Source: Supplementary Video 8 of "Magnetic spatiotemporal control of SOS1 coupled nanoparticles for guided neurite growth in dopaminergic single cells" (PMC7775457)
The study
The authors express HaloTag fusion proteins of active H-RAS or of the catalytic domain of its activator SOS1 (SOS1cat), capture them in the cytoplasm with nanoparticles carrying the HaloTag ligand (HTL), and test whether a magnet can control where the particles and protein are in the cell.

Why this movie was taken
Living human SH-SY5Y neuroblastoma cells were transfected with HT-SOS1cat-Clover and microinjected with HTL-carrying magnetic nanoparticles. A small magnetic tip on a micromanipulator was brought near the cells, repositioned and withdrawn during filming. Only the nanoparticle (rhodamine) fluorescence is shown, in rainbow colours: blue low, yellow medium, red high (colour bar 0 to 1734). The Clover signal is in a companion movie; another set uses particles without HTL as a control. Single panel, fluorescence microscopy, 60x water objective. The printed clock runs from 1 s to 6 min 41 s. Scale bar 20 µm. The paper does not say whether the tip is marked in this file.

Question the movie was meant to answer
Does the distribution of nanoparticles inside the cells change while the magnetic tip is used, and if so where and when?

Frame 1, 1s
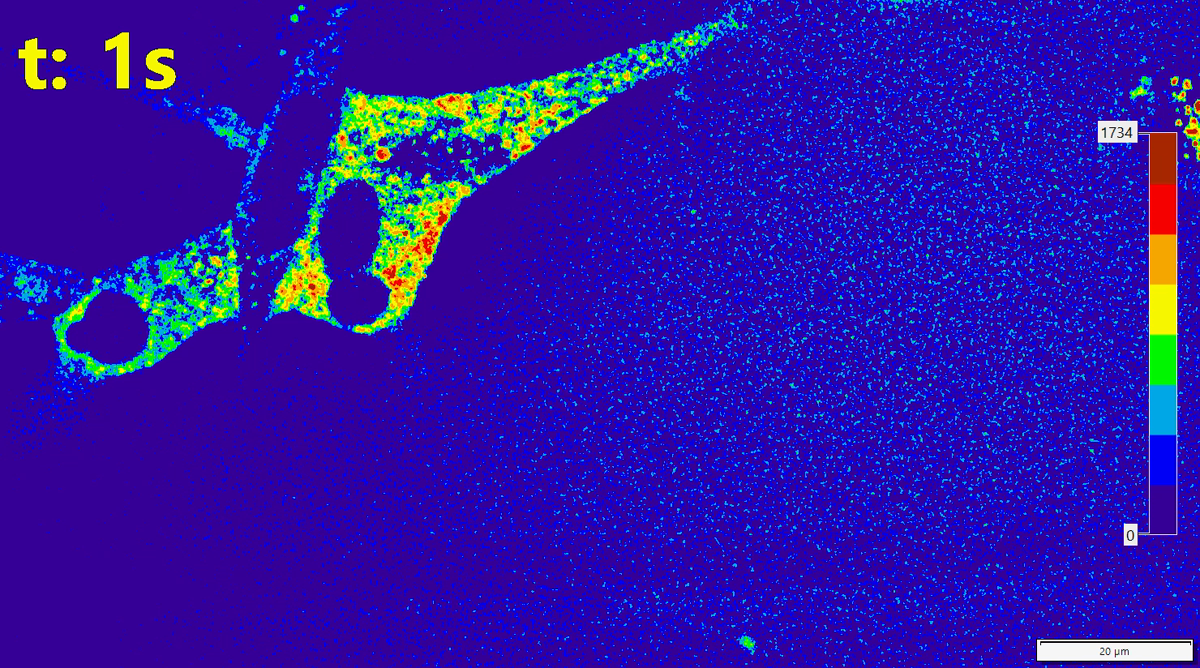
The system is a small cluster of human neuroblastoma cells whose cytoplasm holds magnetic nanoparticles meant to act as movable carriers for a signalling protein. SOS1cat is a nucleotide exchange factor: at the plasma membrane it loads RAS with GTP, so where it sits can decide where RAS signals. HaloTag on SOS1cat should bond covalently to HTL on the particles, but only rhodamine is shown here, so the movie reports particle position, not capture or RAS activity. The experiment asks whether a magnetic pull can bias particles that otherwise spread by diffusion through crowded cytoplasm.

At 1 s the particles have already dispersed through several cell bodies. The companion Clover channel shows strong expression in the brighter cell and its neighbour but little in the long tapering part, although particles are about equally dense there. A soluble protein would even out within one cytoplasm, so the taper is probably a separate, weakly expressing cell overlapping the brighter one, and the patchy gap near their overlap may be its nucleus. Dimmer Clover-negative cells touch the neighbour and the brighter cell's far side. Of the brighter cell's two smooth voids, the upper is probably the nucleus; the lower lacks Clover too and may be a vacuole.

The brighter cell is already richest along its outer flank. Since the tip cannot be identified, this asymmetry is the baseline, not evidence of attraction. The cell-free haze shows only structureless speckle, so I would not read it as particles.

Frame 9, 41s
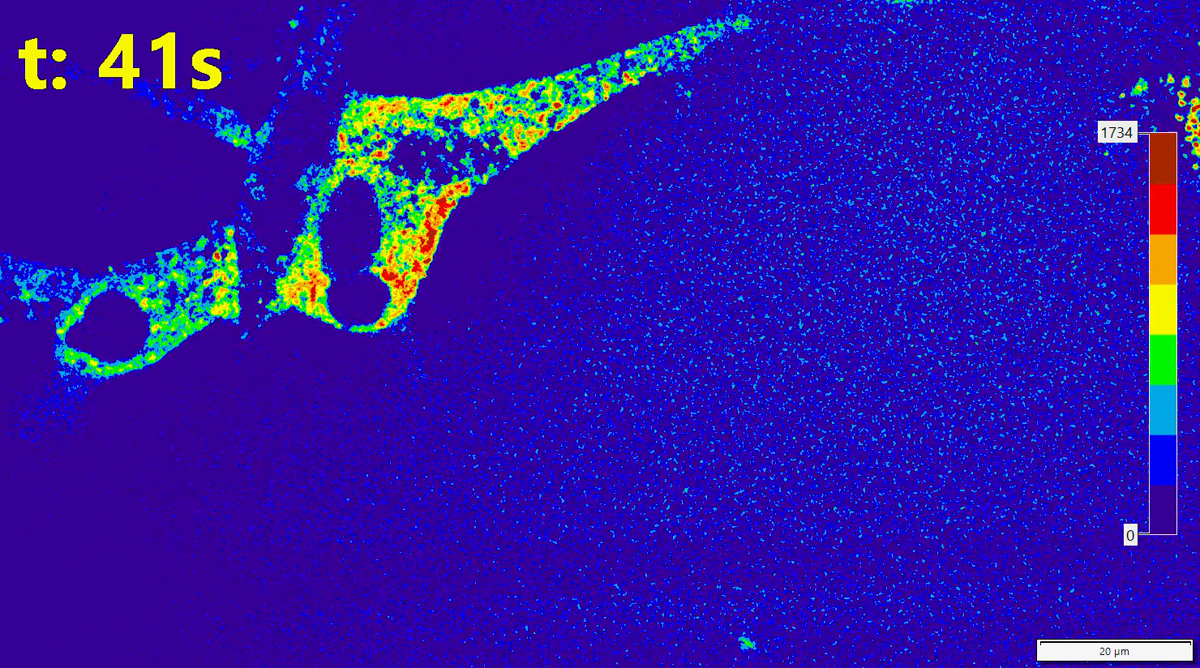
Nanoparticles in both the brighter cell and its neighbour begin to shift the same way, as expected if a magnetic pull is starting to outweigh random spreading. Until about 31 s the pattern mostly flickers, with at most a slight gain along the brighter cell's outer flank. By 41 s that flank is a denser, more continuous band, while the corner facing the neighbour is only just beginning to thin. The neighbour's particles also build up at its edge facing the brighter cell. The voids barely move, so cargo is redistributing within nearly stationary cells.

The plasma membrane probably stops the particles, which would explain why each cell enriches its own edge rather than passing them on. Organelle flow or a small focus change could contribute, since fine detail around the patchy gap also changed, but neither readily explains matching polarity in two cells. The tapering cell shows no clear pile-up at its far end. With the tip unidentified, magnetic attraction remains an inference.

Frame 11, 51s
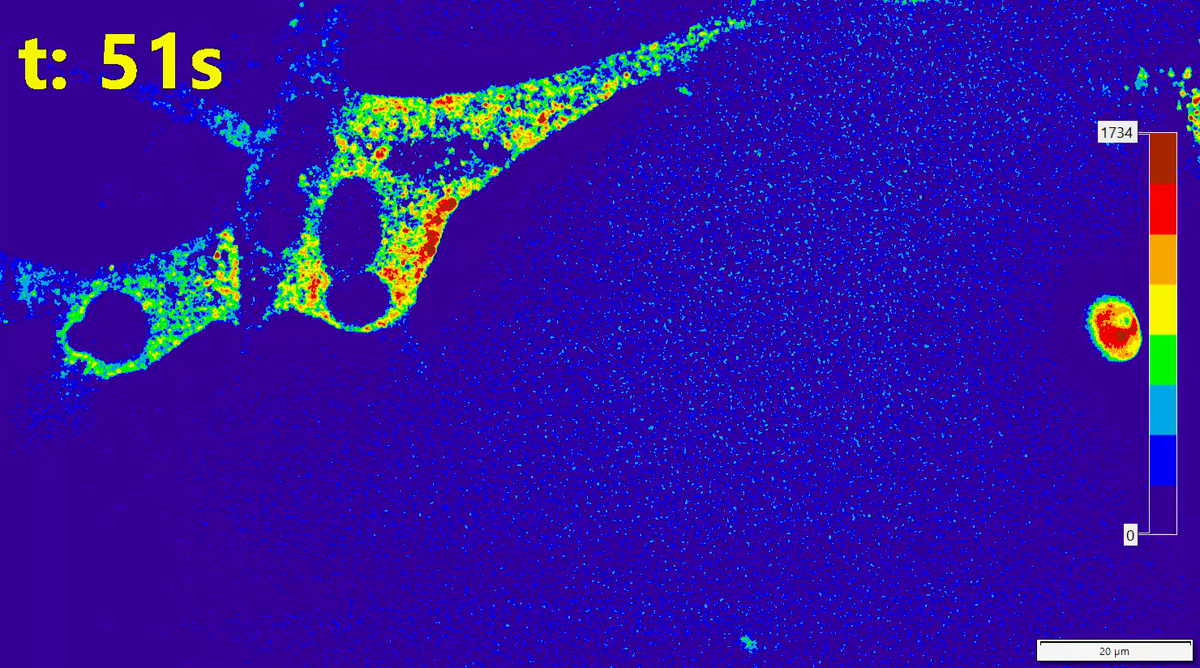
The nanoparticles in the brighter cell continue to pack against its outer flank. The band there is narrower and more intense at 51 s, strongest in its upper half, while the cytoplasm just behind its lower half has thinned. That is what a sustained pull against a membrane barrier should produce, with particles stacking at the cortex while diffusion and crowding oppose them. The neighbour keeps its enriched edge with little further gain, and the nuclear voids stay put, so cargo is still moving within nearly stationary cells.

A compact bright object, 7–8 µm across, has now appeared about 80 µm beyond that flank. It is probably the magnetic tip entering focus, though a drifting particle-laden cell fragment is possible. Both cells' enriched edges face it, which strengthens the magnetic reading. Because the flank was already enriching by 41 s, the tip may have been pulling from outside the focal plane before it became visible.

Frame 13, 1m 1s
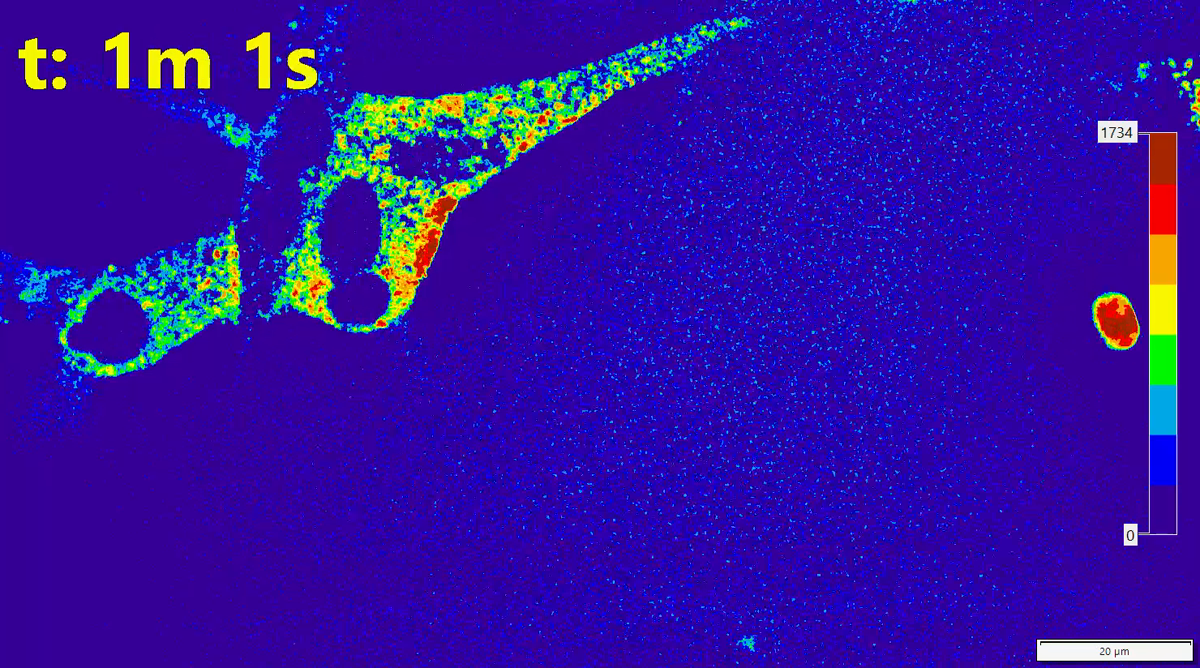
The brighter cell's nanoparticles keep packing against the outer flank, where the upper stretch has consolidated by 1 min 1 s into a nearly continuous band in the top intensity bin. Further gain there would be hard to read from this display. A sustained pull against the membrane remains the best explanation, as the voids and cell outline hold still.

The cytoplasm directly behind the nucleus and lower void still holds its starting pool, whereas the corner of the cell farther back, facing the neighbour, has lost roughly a quarter of its signal since 1 s. The nucleus and void may act as obstacles, since particles there must pass through the thin cytoplasmic rim around them, and some may also be trapped among organelles. The neighbour keeps a compact ridge at its edge facing the brighter cell, with only a slight local gain.

The distant object has become smaller, sharper and brighter with little displacement, as expected of a tip being lowered into focus. That favours the tip reading without proving it, and a stronger pull at the cells is only a guess.

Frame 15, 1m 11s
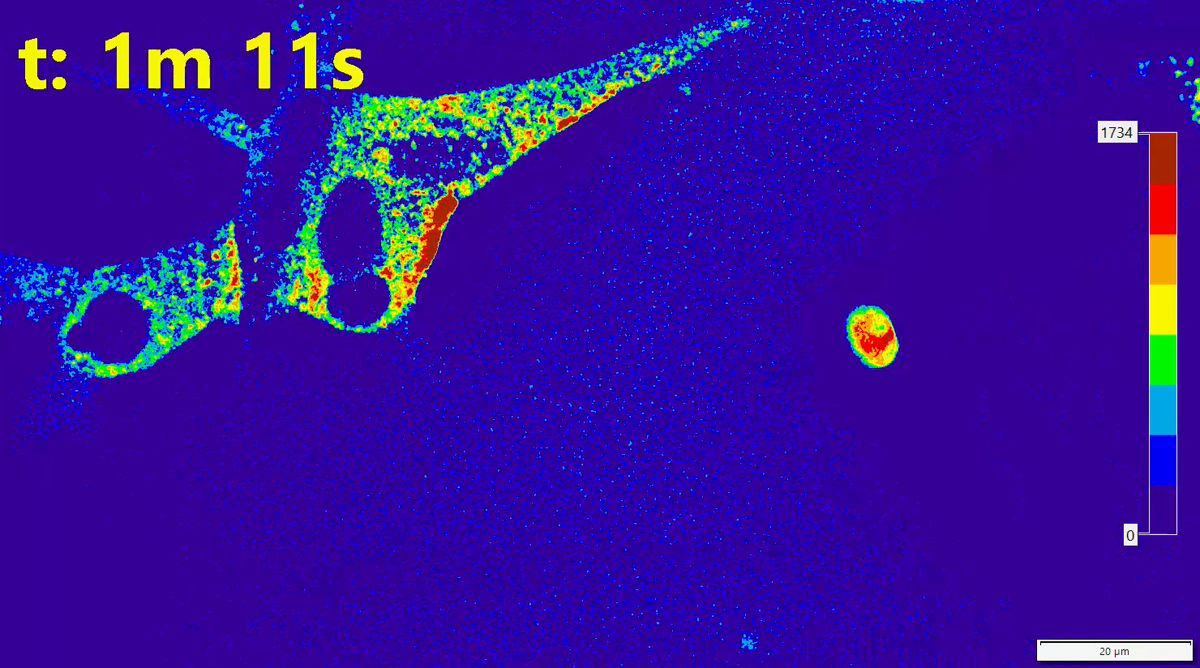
The magnetic pull on the nanoparticles has probably strengthened, because the bright object has advanced about 30 µm toward the cells in 10 s, to roughly 55 µm from the flank. It kept its oval shape while the cells and nearby debris stayed still, which fits a micromanipulated tip far better than a drifting fragment.

The brighter cell's particles respond by compacting into a solid, top-bin band along the outer flank. A separate band now lines the tip-facing edge of the tapering cell, so its particles move across its width rather than toward its far end. The two bands meet a break where the cells join, as expected if each membrane holds its own cargo. The neighbour's ridge stays sharp. Because edges facing the tip gain while the opposite side loses, a general brightness increase is not the cause.

Behind the nucleus and lower void, particles lie hard against their far side at about the starting level, while the cell corner behind them has lost nearly 40% since 1 s. Particles are therefore leaving the rear of the cell but not building up much at these obstacles, so most probably find a way around them.

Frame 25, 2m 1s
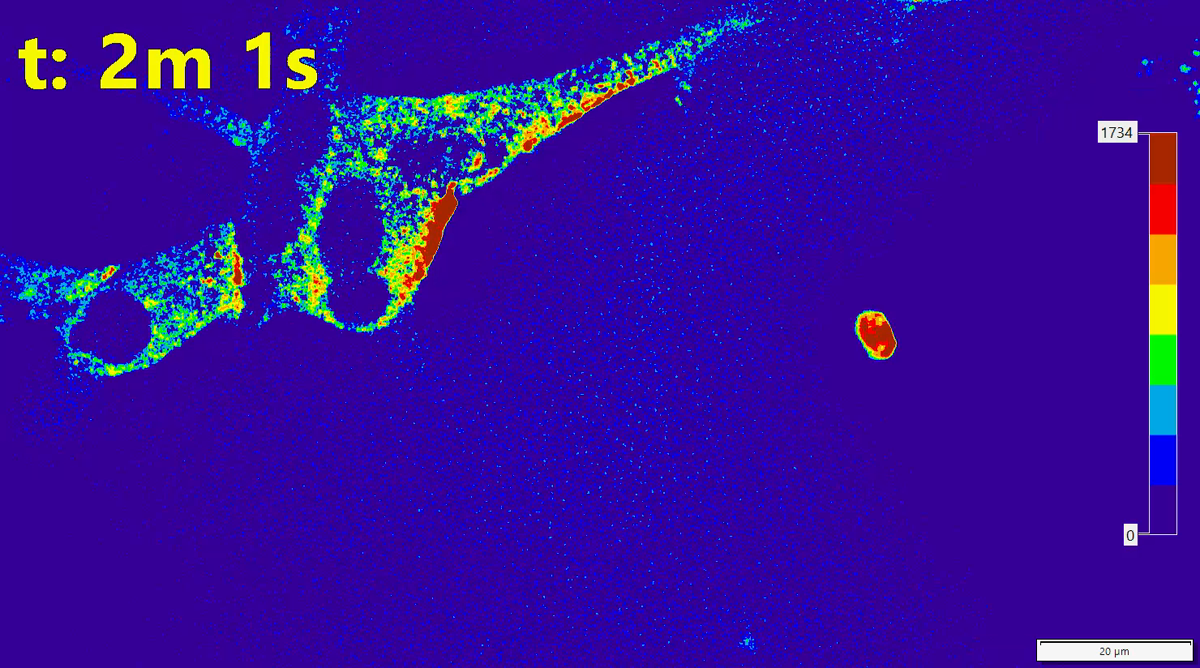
With the tip holding about 55 µm away, the nanoparticles in the tapering cell pack further and then level off, as expected when magnetic drift comes into balance with diffusive spreading. Its patches join into a longer edge band by 1 min 31 s, and that band gains little afterward. In the brighter cell, the top-bin flank band lengthens toward the lower void. The neighbour's ridge stays about level.

Interior cytoplasm looks sparser in both the brighter cell and its neighbour, consistent with local supply feeding these bands. The pool behind the brighter cell's nucleus and lower void has begun to drain; particles may be working around these obstacles.

At about 1 min 41 s the tip abruptly shrinks and brightens, probably from a small focus shift, which may explain part of the interior thinning. A new spot that appears beside the neighbour's nucleus then persists and grows, so it is not only focus. It lies outside the neighbour's Clover outline, at the tip-facing end of the dim Clover-negative cell pressed against it, so a third cell is probably collecting its own particles there.

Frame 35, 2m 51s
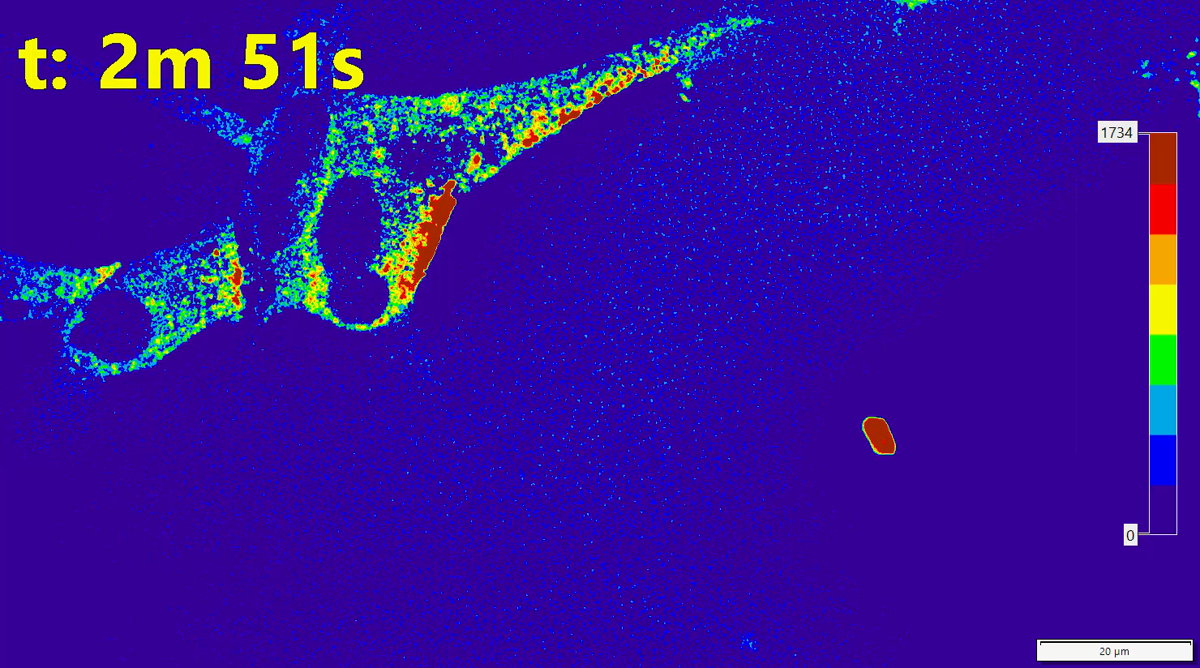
The nanoparticles stay packed against the tip-facing membranes and tolerate a modest change in the direction of pull. After holding position until 2 min 21 s, the tip steps sideways about 13 µm by 2 min 31 s and stays there. Its distance from the brighter cell's flank grows only slightly, but the pull direction rotates by roughly 10°, probably too little to empty a band already pressed against the cortex.

By 2 min 51 s that flank band is thicker and reaches further toward the lower void. Along the tapering cell, now about 10 µm farther from the tip, the edge band is more beaded and slightly weaker. A weaker pull could let particles spread there, but focus could also do this. The neighbour's ridge and the spot in the cell behind it are essentially unchanged.

The haze-free sector turns with the tip, so it is probably the tool's shadow rather than particles being cleared from the medium.

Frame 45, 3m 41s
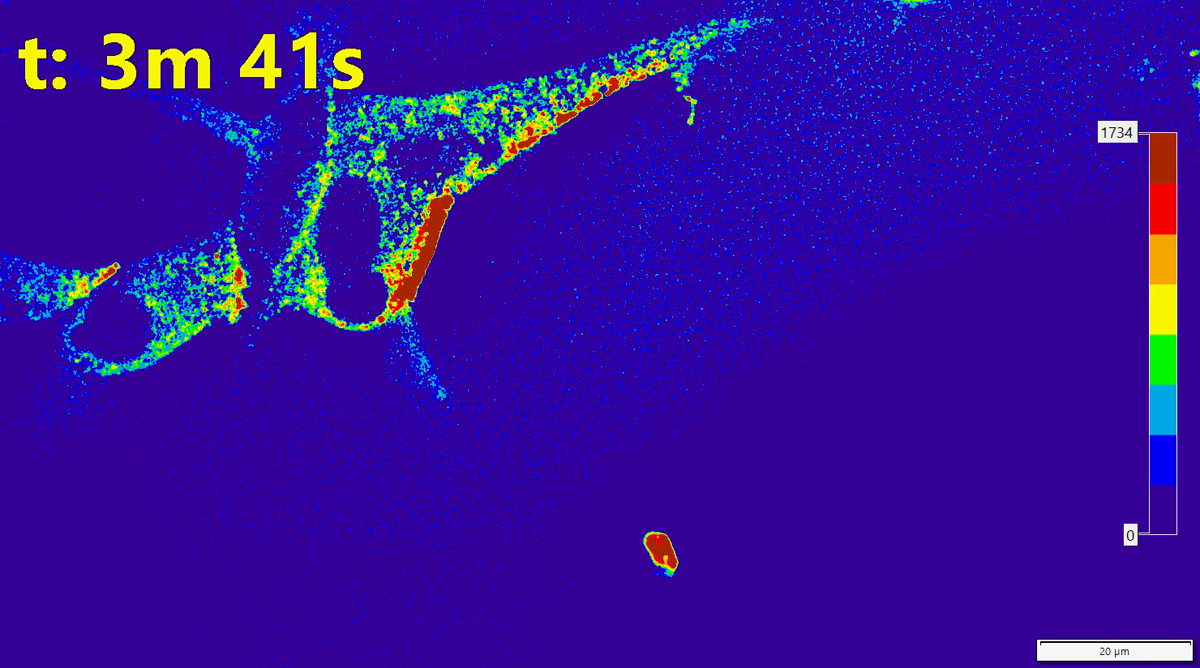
The nanoparticles follow the pull to a new direction, which is the strongest evidence so far for magnetic steering. Between 3 min 1 s and 3 min 11 s the tip jumps about 30 µm, rotating the pull on the brighter cell's flank by roughly 30° and ending about 45–50 µm away. By 3 min 41 s the flank band has filled in at its lower end and receded slightly at its upper end, as if particles slide along the membrane toward the new nearest point.

Particles also fill a thin process, about 12 µm long, running from the lower corner roughly toward the tip. The companion Clover channel shows faint cytoplasm there from the start, so entry into an existing process is likelier than outgrowth. A small side branch of the tapering cell lengthens similarly.

The neighbour's ridge is now the strongest so far. The streak beside its nucleus grows several-fold too, still outside its Clover outline, so the dim cell behind it is packing particles into its own tip-facing end rather than the nucleus shadowing the pull. The tapering cell's edge band is continuous again without being closer to the tip, so distance probably did not explain its earlier beading.

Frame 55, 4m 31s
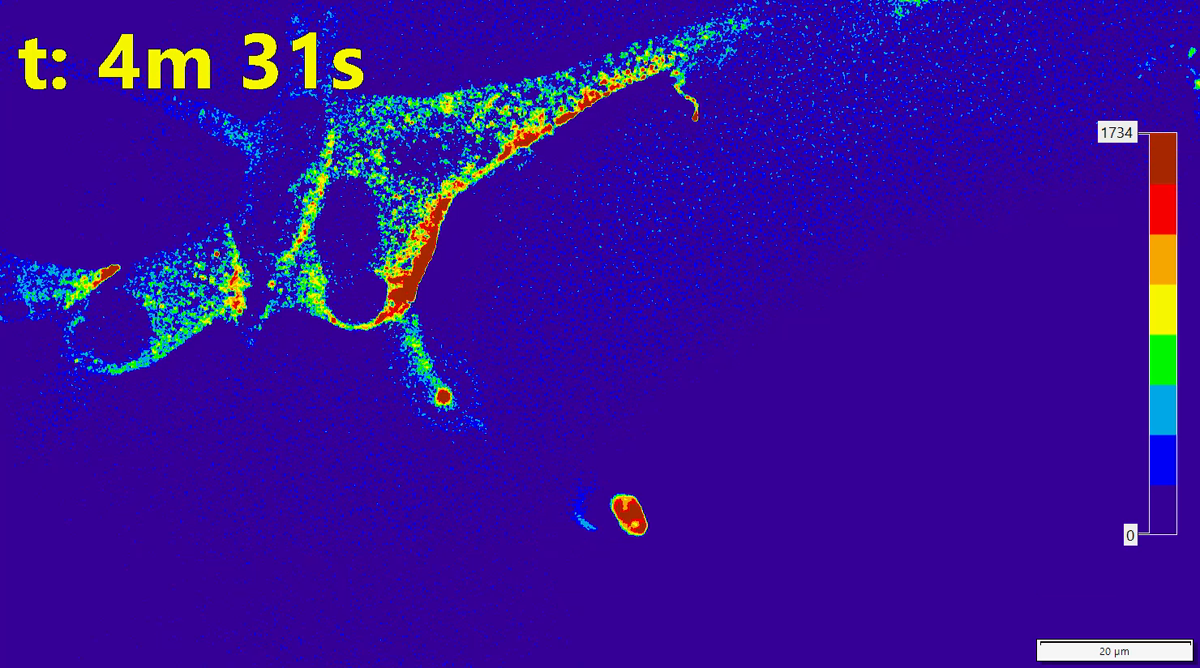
The nanoparticles are now being drawn into the brighter cell's narrow lower process and held at its closed end, so the process works as a funnel. By 3 min 51 s the tip has come about 20 µm closer, to roughly 13 µm from the end of that process, and a small spot marks that end. The tip then backs off to about 30 µm by 4 min 11 s, yet the spot keeps growing, reaching the top bin. Particles also fill the shaft behind it, so they are probably still arriving from the cell body under the weaker pull.

The process end stays in place, which favours filling of an existing process over outgrowth. A faint fan around and beyond it may be a thin growth-cone-like sheet, though focus could reveal it. The tapering cell's side branch also gains a bright spot.

The flank band keeps shifting toward its lower end. The neighbour's ridge peaks near 4 min and then softens slightly, while the streak in the dim cell behind it roughly doubles. A fainter band also lines the far side of the brighter cell, just outside its Clover outline, so another Clover-poor cell is probably packing particles against that contact.

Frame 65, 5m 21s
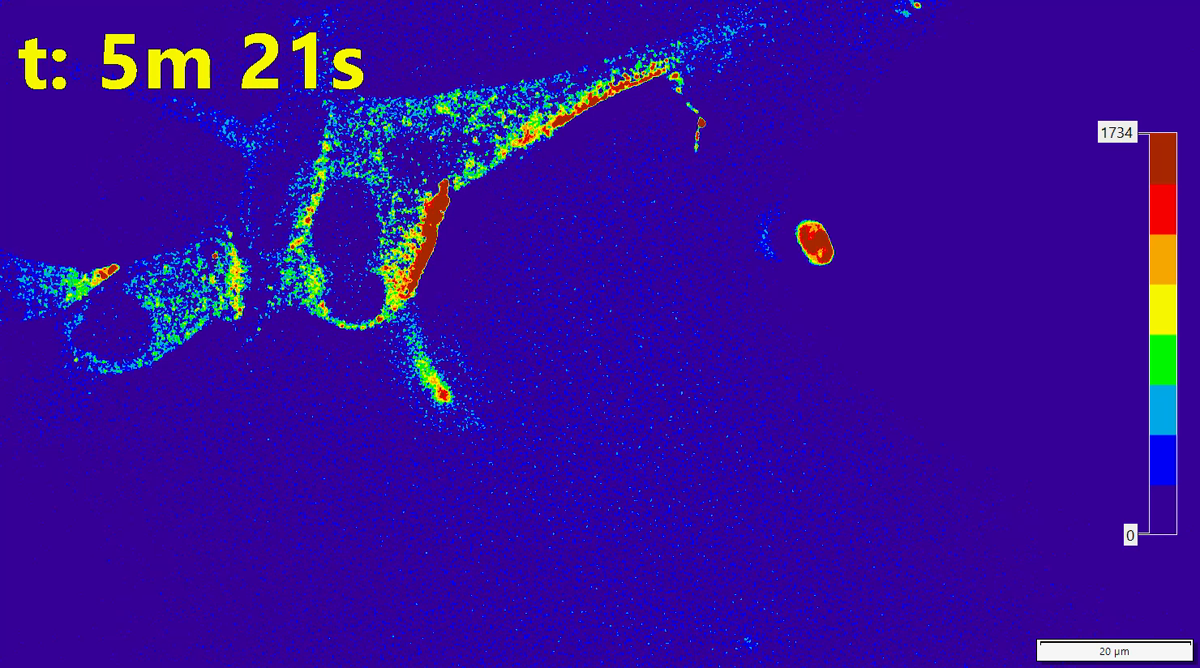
The nanoparticles track a large reversal in pull, showing that the packed bands stay mobile. After about 4 min 41 s the tip sweeps past the brighter cell, level with its flank by 5 min 1 s, rotating the pull there by roughly 50°; after 5 min 11 s it retreats to about 50 µm. The flank band leaves the rim beneath the lower void and concentrates higher, ending in a sharp upper point where the brighter cell meets the tapering one. The tapering cell's edge band thins near that contact and consolidates farther out, probably as particles slide along the membrane.

In the lower process, the compact end spot spreads back along the shaft, as expected when diffusion is less opposed.

The side branch instead gains beads about 4 µm beyond its former bright spot once the tip comes within roughly 16 µm. That spot was therefore probably not the branch's end, unless the branch itself was stretched. Focus shifted too, but the beads persist as focus recovers.

The neighbour's ridge loses about a third of its excess over the cell interior. The streak in the dim cell behind it holds until 5 min 11 s, then falls as the tip retreats.

